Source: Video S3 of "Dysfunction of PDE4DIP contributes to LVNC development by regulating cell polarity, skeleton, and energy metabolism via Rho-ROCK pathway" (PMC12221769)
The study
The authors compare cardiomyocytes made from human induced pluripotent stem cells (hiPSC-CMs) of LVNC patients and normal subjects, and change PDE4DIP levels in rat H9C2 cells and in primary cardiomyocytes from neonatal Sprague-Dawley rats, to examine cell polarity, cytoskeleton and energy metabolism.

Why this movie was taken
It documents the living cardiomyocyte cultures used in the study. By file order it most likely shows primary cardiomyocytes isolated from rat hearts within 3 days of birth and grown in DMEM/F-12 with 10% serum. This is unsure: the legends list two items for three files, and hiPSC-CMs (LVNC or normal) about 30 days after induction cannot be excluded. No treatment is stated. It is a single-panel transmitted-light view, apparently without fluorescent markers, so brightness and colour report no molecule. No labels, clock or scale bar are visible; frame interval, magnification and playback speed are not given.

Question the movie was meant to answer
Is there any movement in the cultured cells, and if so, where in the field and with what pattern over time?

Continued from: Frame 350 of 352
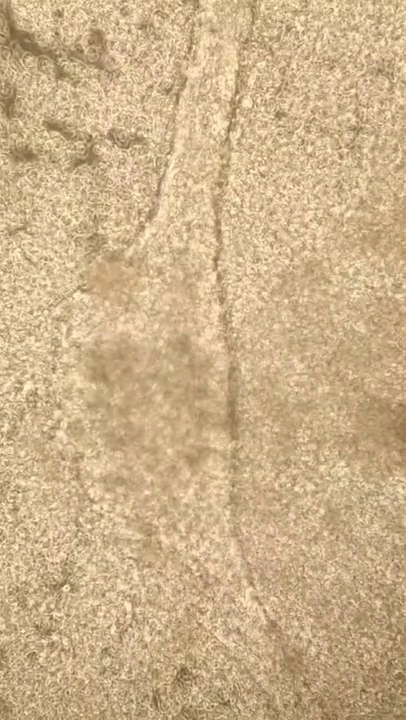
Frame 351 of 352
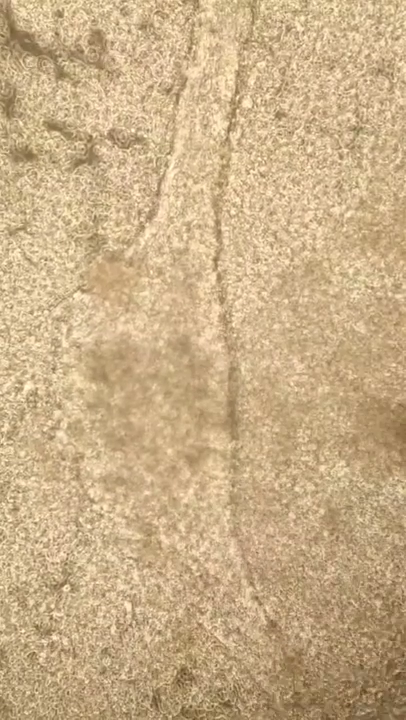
The culture ends at rest. The cord's narrow part, its shoulder, the dense patch and the clumps all hold their places in this last step, so the cells that contracted from frame 318 have relaxed, with calcium probably low again. No new jump toward the clumps, which opened each beat whose start was recorded, is under way.

The only change is the shade, which deepens over cells beyond the cord's far end and blurs part of its margin there without drawing the cells in.

Taken together, this tissue beat five times: once as the movie opened, then from frames 56, 243, 264 and 318. Each beat was centred on the cord, and those from frames 56, 243 and 318 took nearly the same two-phase path. The intervals were uneven, with one long pause and one early beat. Movement beyond the cord was small and nearly simultaneous, so neither a sheet-wide contraction nor a propagating wave is shown, and the movie by itself says nothing about PDE4DIP.

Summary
This dense sheet of heart cells, neonatal rat or human stem-cell-derived, is crossed by a cord that widens into a darker, probably thicker patch. In other cardiomyocyte cultures, an action potential raises calcium, myosin pulls on actin and cells shorten; gap junctions spread the impulse, and calcium removal lets elastic tissue recoil.

Here the cord beat five times. The first beat was under way as the movie opened and reached its extreme near frame 8; the others began at frames 56, 243, 264 and 318. In those from 56, 243 and 318 the narrow cord jumped toward the clumps within a few frames, swung about a fifth of its width past rest in the opposite direction by ten to twelve frames after onset, and relaxed over roughly the next ten. The spot, strand and patch were dragged along. The beat from 264 came as soon as the cord had relaxed and slid lengthwise as well. From about frame 80 to 242 the tissue rested.

The shade over the near-edge cells, deepest around frames 61–63, masked them and left them in place. Shading also came at frames 178 and 231 without a beat, and the beats from 243 and 318 began without shading, so it did not cause the movement. The slow shift between frames 204 and 224 was a turn of the whole view by less than one degree.

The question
Yes, the culture moves, and the movement is contraction-like. It centres on the narrow cord and its shoulder, is about half as large in the patch, small in the clumps, and nearly absent in the sheet beyond the cord, so camera movement cannot explain it. The repeated abrupt start, reversal and slower return fit cardiac twitches, although no calcium, voltage or force was recorded. Timing is irregular: the extremes of the first two beats lie 60 frames apart, and the following onsets are separated by 187, 21 and 54 frames. In the companion movie of a similar dense sheet, contractions recur about every 60 frames, so this culture may have dropped beats and added an early one; that is a guess. Moving parts start within a frame or so of one another, too close to show a wave. No rate in beats per minute can be given, because the frame interval is unknown.

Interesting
1. Most beats have two phases, first toward the clumps and then further the other way. Different groups of cells may shorten in turn, perhaps on the clump side and then along the cord's far flank; in human stem-cell-derived sheets, contraction can start at several sites (PMC7511828). Tilting of the tissue out of focus is also possible. Confidence is high for the two phases, low for their cause. Calcium imaging with motion tracking and focus stacks would separate these.

2. A pause of about 160 frames precedes two beats only 21 frames apart, the second along a different path. Irregular intervals and changing sites of origin are known in murine cardiomyocyte cultures (PMC9541716). A silent pacemaking site, conduction block or an extra impulse could be involved. Confidence is high for the irregularity, low for the mechanism. Long recordings on electrode arrays, with pacing, would test this.

3. The clumps look broader and darker with each beat and pale as the cord relaxes, while ring-like bodies lie around them. The tissue probably bulges or tilts as it contracts, and the rings are probably loosely attached rounded cells, blebs or debris. Confidence is moderate about the focus change, low about viability. Focus stacks, blebbistatin to stop contraction, live/dead dyes and gentle washing would test this.

